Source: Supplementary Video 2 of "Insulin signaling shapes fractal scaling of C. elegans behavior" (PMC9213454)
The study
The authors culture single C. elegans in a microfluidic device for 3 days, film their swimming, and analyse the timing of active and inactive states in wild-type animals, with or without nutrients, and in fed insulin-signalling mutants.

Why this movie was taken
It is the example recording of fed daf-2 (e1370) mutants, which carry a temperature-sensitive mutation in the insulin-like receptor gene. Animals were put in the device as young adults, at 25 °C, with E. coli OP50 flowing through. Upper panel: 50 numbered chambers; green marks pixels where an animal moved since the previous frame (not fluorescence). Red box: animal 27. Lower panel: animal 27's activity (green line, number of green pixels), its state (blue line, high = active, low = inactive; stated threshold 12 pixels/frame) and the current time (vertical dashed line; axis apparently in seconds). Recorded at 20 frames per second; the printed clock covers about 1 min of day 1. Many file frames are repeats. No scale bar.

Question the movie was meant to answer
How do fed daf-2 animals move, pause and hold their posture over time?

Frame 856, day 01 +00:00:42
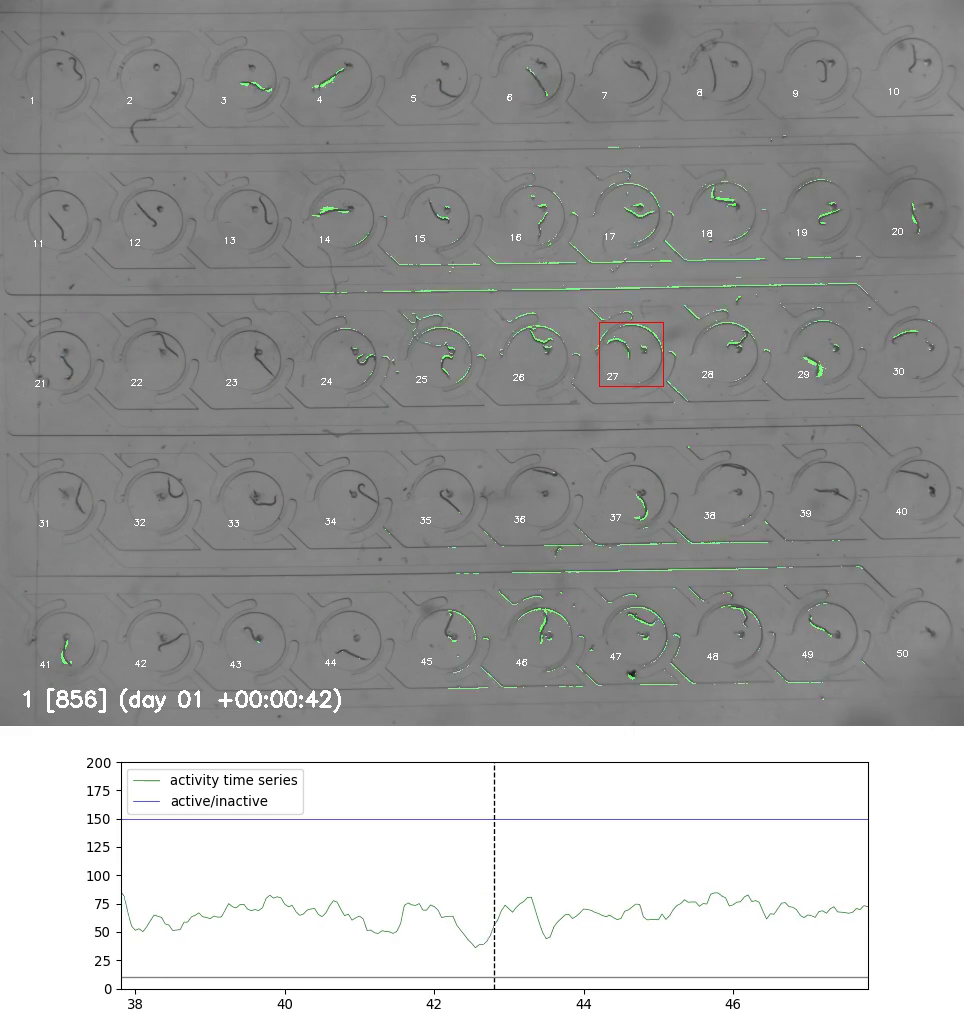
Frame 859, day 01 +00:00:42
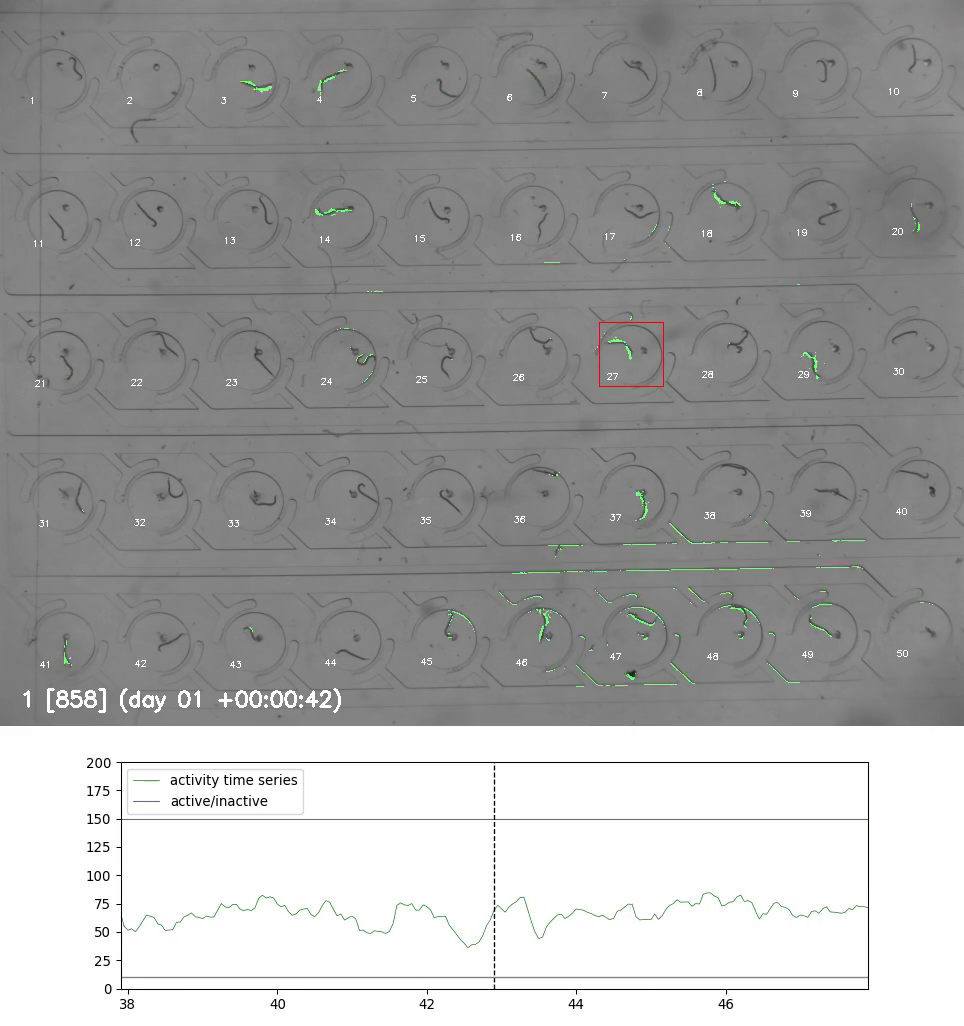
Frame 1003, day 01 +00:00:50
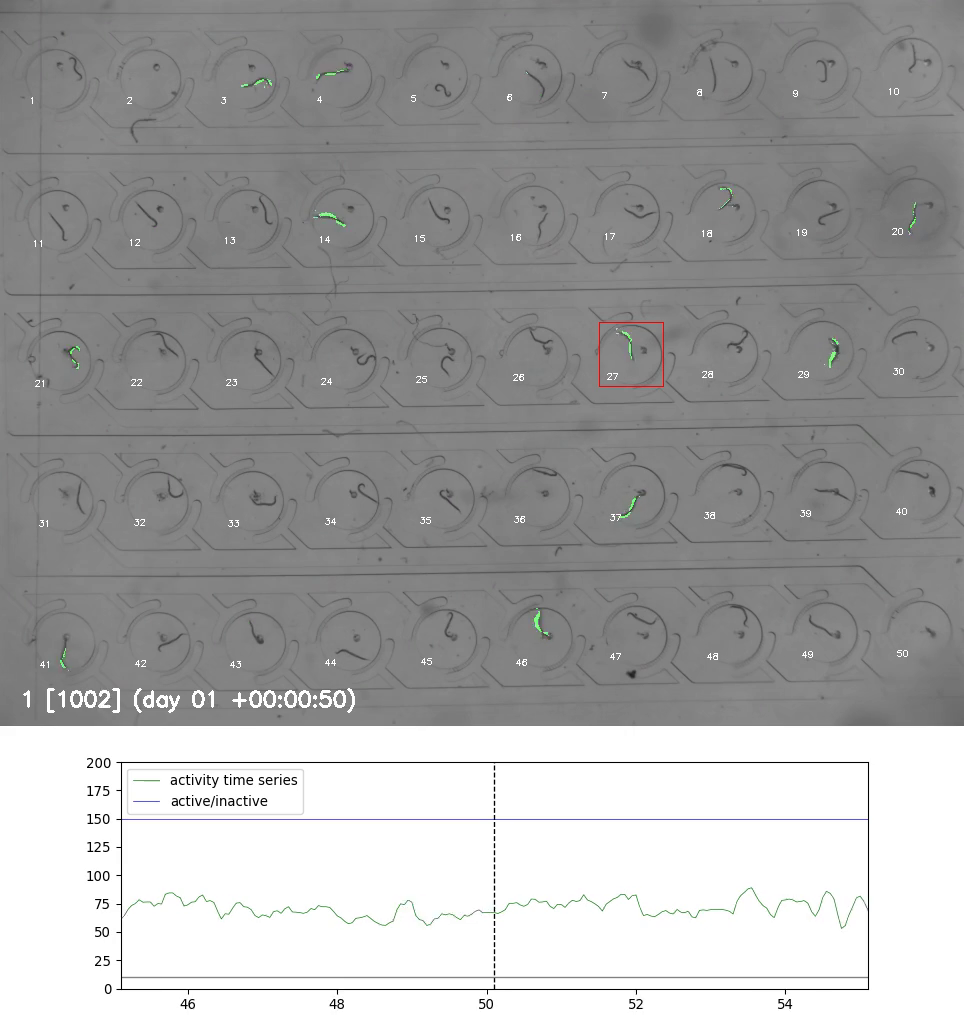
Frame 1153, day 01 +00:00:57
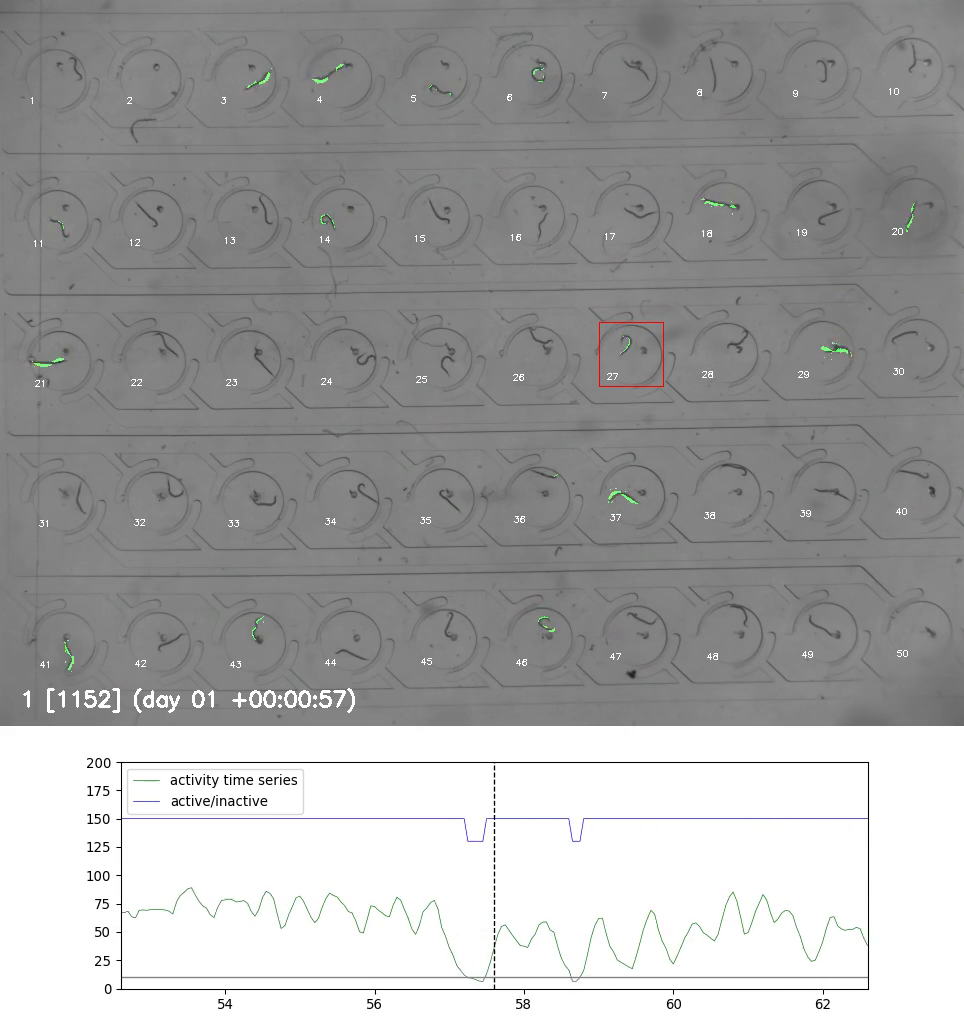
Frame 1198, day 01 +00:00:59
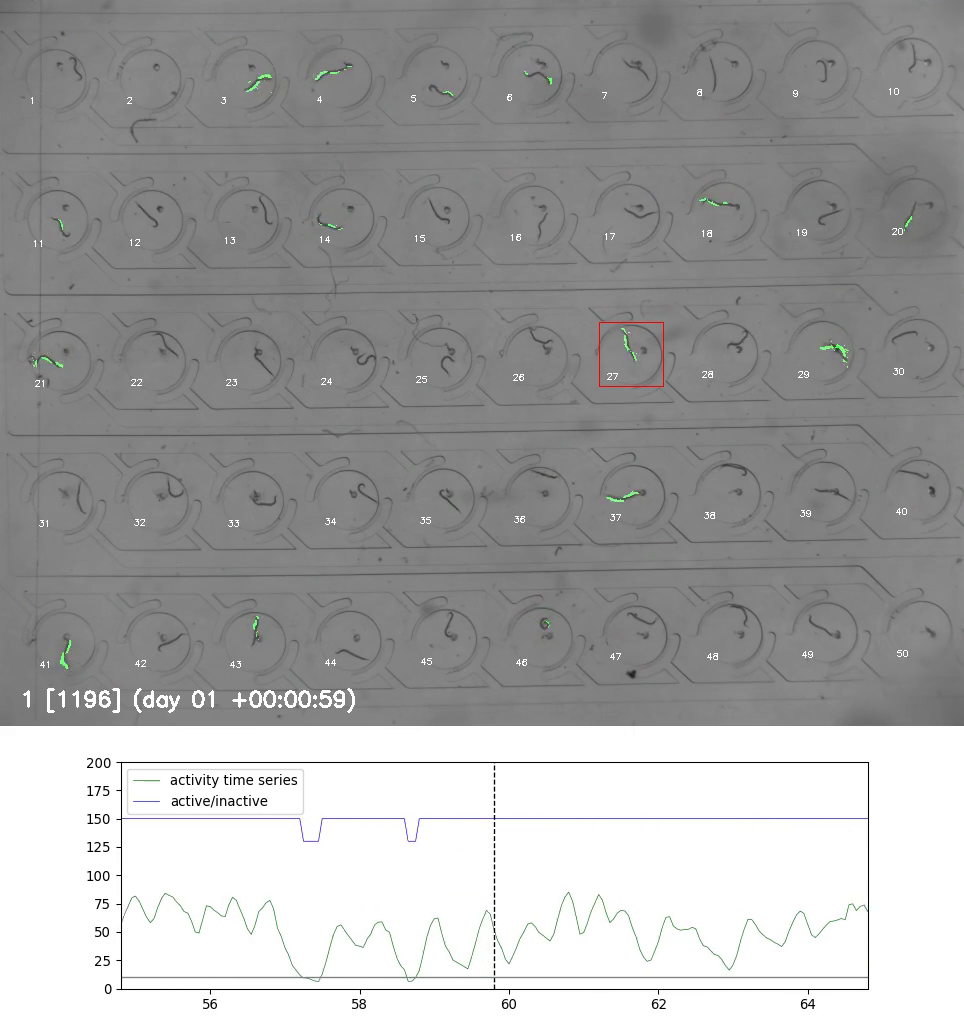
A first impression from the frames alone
Side-to-side alternation stops while local movement continues. The worm stays curved toward one side for over two seconds, against a usual half-cycle of about 0.25-0.3 s. During this time it partly opens, sweeps its ends and closes again, giving two short inactive calls. The active/inactive trace reads two brief lapses separated by activity, but the body suggests one longer failure to switch sides. The pause may come from a stuck half-cycle (sustained excitation of one muscle side, or failure to recruit the other) rather than simple loss of drive.

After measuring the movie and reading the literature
Swimming worm's body stays bent while head swings
In one event in one mutant worm, the middle and rear of the body stayed bent to one side for over two seconds through two brief, already reported pauses, while the front of the body swung to the other side and back.

What counts against the finding comes first. The claim that side-to-side alternation stops is not true of the whole worm. Between the two pauses the front third bends to the other side (57.9-58.1 s, about -0.7 rad, visible as an S-shape in frames 1159-1165), returns, and reverses again at 59.1 s, inside the claimed window. The size of that first half-beat is ordinary for this animal. The front therefore keeps alternating, at about 1.5 s per cycle rather than about 0.6 s.

What holds is behind the front. In this single event the middle third stays bent to one side for 2.3 s and the rear third for 2.8 s, against a usual 0.3 s and earlier maxima of 1.3 and 0.8 s. The two still postures bend to the same side. A middle-third hold with the front going over and back was scored in 3 of 195 runs of this animal, and only this one is cleanly tracked.

The pauses are known. The authors call them posing, list them at 57 and 58.5 s in this movie, and say that the mechanism is unknown. The figures I opened show activity and its statistics, not bend side or front versus rear.

I tested whether same-side pairs are a general feature. Under strict tracking they were 13 of 17 in wild type, 23 of 43 in daf-16 and 7 of 9 in daf-2. The daf-16 figure is at chance, the daf-2 one is not significant, and the wild-type one is borderline with repeated pairs per animal. A first, looser count had looked stronger. The exact pattern of animal 27 was flagged in 5 of 13, 2 of 23 and 3 of 7 same-side pairs, but among the nine pictured only animal 27 is clear, and two pairs in wild-type animal 18 are plausible. I claim nothing beyond animal 27.

The best account is two ordinary poses, by chance or not on one side, during a slowed stretch, with one front half-beat that the rest of the body did not follow. A whole-body stuck half-cycle is disfavoured by the front reversal. A failure of the bend to travel backwards remains possible; the next, larger front reversal did reach the middle. Neither cause is tested, since the movie has no nerve or muscle signal. The RIS stop neuron, which halts worms with posture held, is the nearest mechanism I read, as an analogy only. A proper test needs overlay-free video of many poses with the head marked, then dorsal and ventral muscle calcium.

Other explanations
1. Whole-body stuck half-cycle (reader's reading). For: middle and rear one-sided 2.3-2.8 s. Against: the front reverses at 57.9 and 59.1 s. Needs muscle or motor-neuron imaging, not available. 0.08.
2. Regional failure: the front half-beat fails to travel back. For: front -0.70 rad while the middle is +0.6 to +0.8; that half-beat is between this animal's 25th percentile and median. Against: one clean case in 195 middle-third runs; the next, larger front reversal at 59.1 s does reach the middle (-0.26 at 59.2 s, -0.65 at 59.6 s); few or no clear repeats elsewhere. 0.20.
3. Loss of drive with relaxation. Against: held postures are strongly bent (a check gives 3.5 and 2.5 rad whole-body turning, an overestimate at the rear because its background differed). 0.04.
4. Artefact. Against: images from 1131 to 1199 are distinct apart from one near-identical step at 1175, inside the second still posture; chamber and spot are steady. 0.03.

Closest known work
Nearest, opened: PMC9213454 (source): the same two pauses, listed as posing. Left as new: that both share one side, with the front reversing between them while the middle and rear do not (1 event).
PMC7478975 (passages opened): defines posing as being transiently motionless in a bent posture during beating; no bend side in the passages read.
PMC6736843 (passages opened): RIS activation stops locomotion with posture and muscle tone held and slows oscillation; optogenetic, not spontaneous posing in liquid.
PMC8560089 (passages opened): proprioceptive-threshold model of side switching; no spontaneous multi-beat holds in the passages read.
PMC2834598 (keyword search within the paper): swimming quiescence scored by bend count.
PMC4099128 (not opened, abstract only): bent posture in lethargus, a different state.
Ten searches at most were allowed; absence from them is weak evidence.

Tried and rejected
Measurements against my first reading: (a) looser same-side counts (wild type 15/20, daf-16 28/46, daf-2 9/11) shrank under strict tracking to 13/17, 23/43 and 7/9, so same-side pairing is not a general excess; (b) opposite-side pairs exist in all three movies (4, 20 and 2); (c) among same-side pairs the middle itself reversed in 5 of 13 wild type, 16 of 23 daf-16 and 4 of 7 daf-2; (d) I had called the front half-beat shallow and the slowed cycle 1.1-1.2 s; a check gives an ordinary amplitude and about 1.5 s.
Failures: a check cropped the wrong place; checks hooked the tail onto a bright patch (corrected in 34); an absolute 12-pixel threshold failed across movies and became relative, which recovers the listed poses in daf-2 27 and daf-16 23 but only 2 of 9 in wild-type 26, so pose rates are not compared; a check returned nothing. In a check, 33 of 102 pairs were untracked or too weakly bent.

